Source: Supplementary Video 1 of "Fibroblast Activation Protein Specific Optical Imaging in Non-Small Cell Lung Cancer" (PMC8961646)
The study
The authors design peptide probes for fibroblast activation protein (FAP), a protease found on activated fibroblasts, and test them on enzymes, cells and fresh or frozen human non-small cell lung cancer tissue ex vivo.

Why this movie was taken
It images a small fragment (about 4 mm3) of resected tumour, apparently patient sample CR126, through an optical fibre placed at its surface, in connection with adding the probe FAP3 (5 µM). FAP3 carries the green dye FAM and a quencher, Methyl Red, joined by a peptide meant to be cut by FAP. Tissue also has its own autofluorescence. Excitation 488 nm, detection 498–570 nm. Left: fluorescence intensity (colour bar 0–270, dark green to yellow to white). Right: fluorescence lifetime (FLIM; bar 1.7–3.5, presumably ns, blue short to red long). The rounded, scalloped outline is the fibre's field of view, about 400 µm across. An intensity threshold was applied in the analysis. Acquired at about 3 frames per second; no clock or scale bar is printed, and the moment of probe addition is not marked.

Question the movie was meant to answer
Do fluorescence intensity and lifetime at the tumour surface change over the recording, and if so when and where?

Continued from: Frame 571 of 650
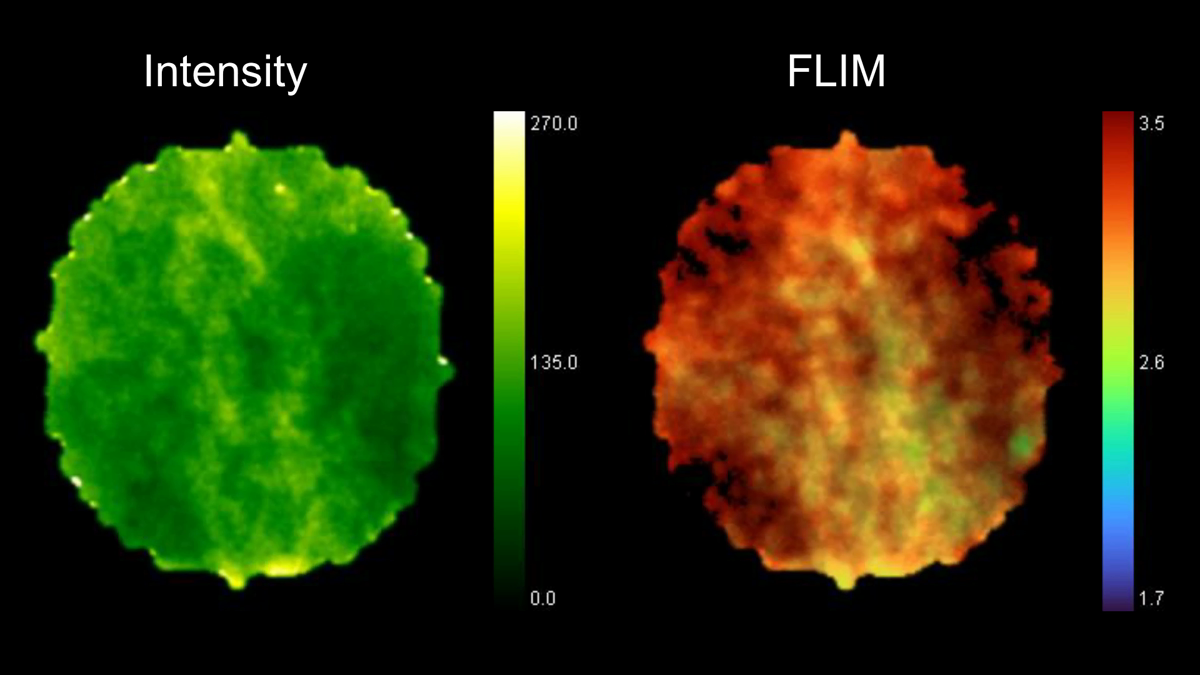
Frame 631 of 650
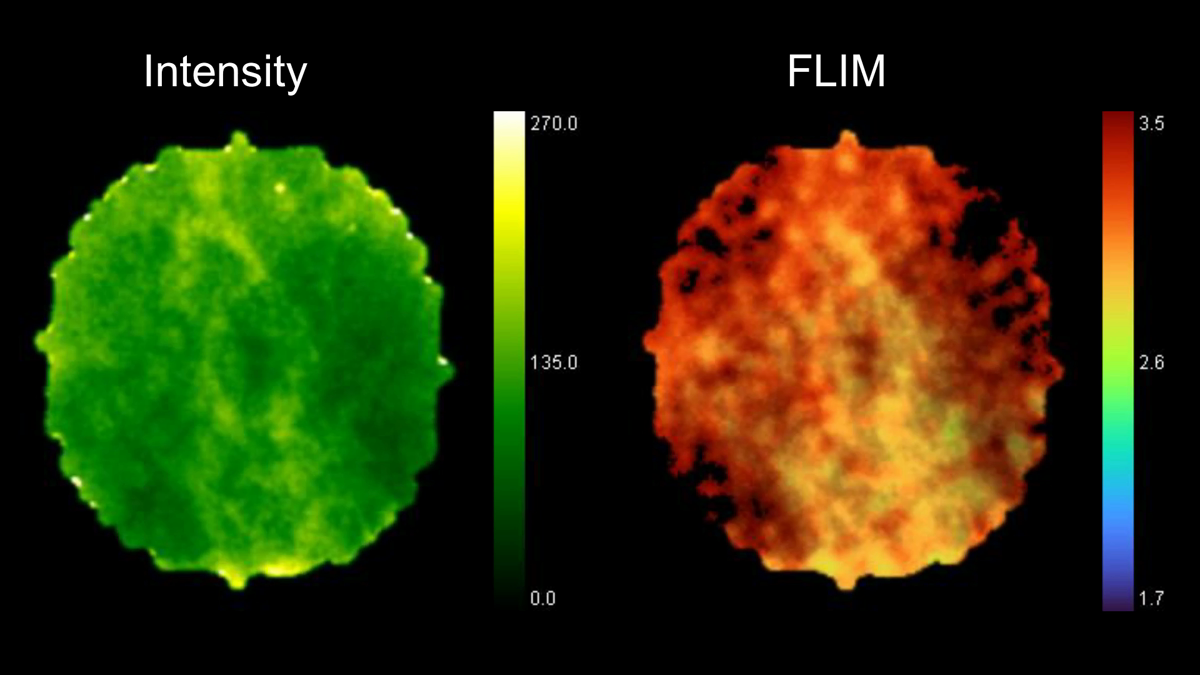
The flanks keep gaining light and lifetime while the matrix changes little, and the tumour surface stays nearly in place. Over about 2 s the dim flank brightens by about 6% and the lower wedge by about 4%, with a smaller gain of 2–3% at the upper margin and opposite upper flank. Lifetime in the upper flanks rises to nearly 3.4. The upper band edges up from about 3.11 to 3.14 and the lower matrix from about 2.91 to 2.93, having touched 2.95 on the way, and both hold their brightness to within about 1%.

Because the surrounding tissue brightens more than the matrix, the bands stand out less. Added FAM spread fairly evenly, mixing with stronger collagen or elastin emission in the matrix, fits this better than strong cleavage at FAP-bearing stroma. Bleaching would not brighten the flanks.

The short-lifetime spot fades to about 2.8, nearly matching its surroundings, as expected if longer-lived emission increasingly masks a small emitter. The gaps break up and re-form rather than simply widening, so lifetimes there probably hover near the upper display limit.

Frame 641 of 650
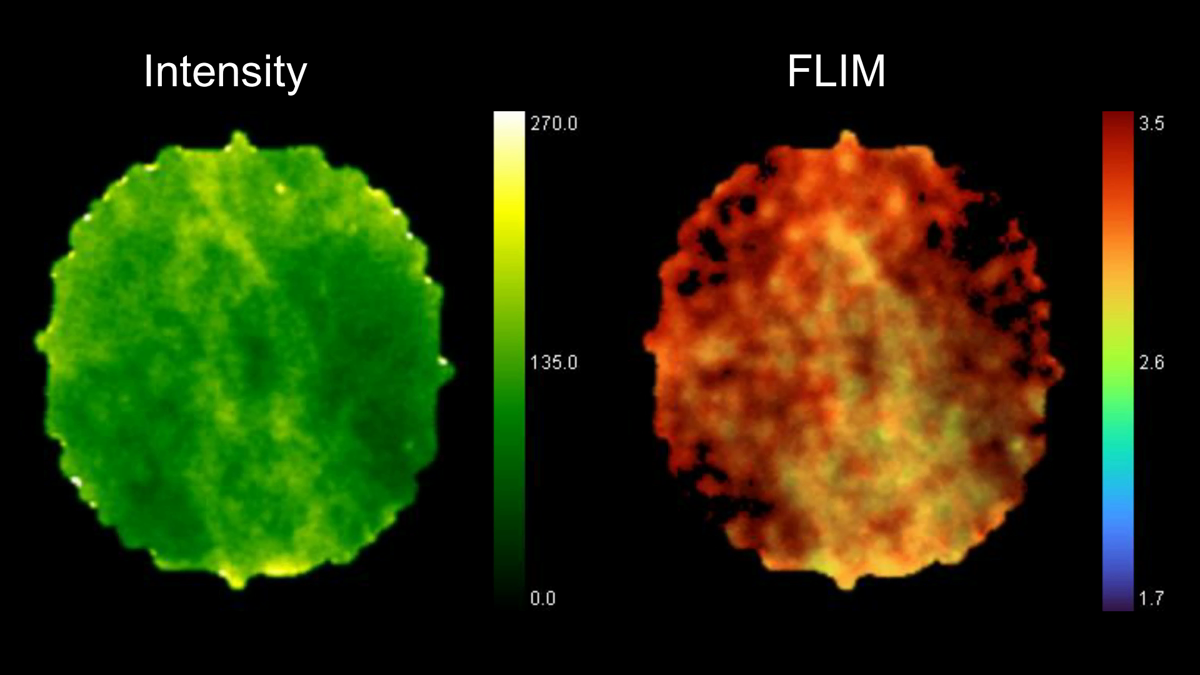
The edges of the tumour surface brighten once more in this single image step (about 0.3 s), while the matrix below shows no accumulation of FAM. The upper part of the dim flank gains about 4% and the other flanks and upper margin about 2%. The upper band gains 1–2% and the lower matrix nothing. The tissue itself hardly moves.

Lifetimes stay where they were: about 3.4 in the upper flanks, 3.15 in the upper band and 2.93 in the lower matrix and the strip beside the central island. These structures look shorter-lived only because the lifetime panel has been drawn darker, so the small lengthening already seen in the matrix still stands.

Gain at the edges without change in the lower matrix continues to fit dye entering from the sides. FAP cutting probe there is possible, but one step of about 0.3 s cannot tell the two apart. Gaps widen in both flanks, again where lifetime is near the display limit rather than where light is weak.

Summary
FAP on activated fibroblasts should cut FAP3, freeing FAM from Methyl Red so that emission rises and lifetime lengthens. Tumour tissue also glows by itself, and its patchy bands are probably collagen- or elastin-rich matrix.

The film holds only 65 different images, each shown for ten frames. At three per second it covers about 22 s. In the first 3 s tissue shifted against the fibre and fluid apparently entered the gap twice (about 0.7 and 2 s), perhaps carrying FAP3. From about 3 to 5 s a branching matrix band settled and slid, shearing at first and then as one sheet. Tissue then stayed nearly still, apart from small slips at one flank, while lifetime and brightness rose together. Between frames 221 and 641 mean emission rose by about a fifth, and between frames 151 and 641 the typical lifetime went from 2.8 to 3.1. The upper flanks ended near 3.4, the upper margin and upper band near 3.2, and the lower matrix near 2.9 with no gain in light. Bleaching cannot add light; free FAM mixed with autofluorescence fits better.

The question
Yes, both signals change. Intensity changes abruptly early on, through movement and fluid (frames 11–81; frame 61 is clearest). Lifetime and intensity then rise slowly, from about frames 161 and 231, strongest at the flanks and upper margin and weakest in the lower matrix (compare frames 151, 451 and 641). Gains are steepest around frames 461–511, when one flank also slips. Lifetime values average about five images, so they cannot be read for any single early event. Gaps where values are longest mean that the largest rises may be lost.

The movie does not show that FAP caused the rise. Probe addition is unmarked, no label locates fibroblasts, and there is no inhibitor or probe-free control. Dye entry, other proteases and changing contact remain possible.

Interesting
First, the light added after tissue settled carries a long lifetime. Where brightening is clear, the two signals together need an added component of roughly 4 (3.8–4.7 by region), close to free FAM, whereas the early fluid, allowing for averaging, was probably near 2.4–2.6. If that fluid was FAP3, unchanged probe entering the tissue would not explain the rise; cleavage by FAP or another protease, or free dye in the solution, could. Confidence is low to moderate, because the estimate assumes that lifetimes average by light collected. Test with a FAP inhibitor, uncleavable probe, and fluid measured alone.

Second, the rise is strongest at the edges, and the lower matrix lags. Dense matrix may slow dye entry, or its own emission may mask FAM. The pattern is fairly certain, its cause is not. About 20 s is short for an enzyme but long enough for a small dye to spread through part of the field. Test with free FAM or inert dye, and separate the two emissions by fitting the decay or the spectrum.

Third, small dim islands within the band moved with the tissue and often had longer lifetimes than the matrix. They could be cell nests within stroma: in other lung samples elastic fibres glow under 488 nm light and tumour cells hardly do [PMC6558449]. A tiny short-lifetime point (about 2.1–2.4) also travelled with the tissue, so it is a particle or cell there rather than a fibre defect. That both belong to the tissue is likely; their identity is a guess. Test by marking the imaged face, then staining for FAP, cytokeratin and collagen.

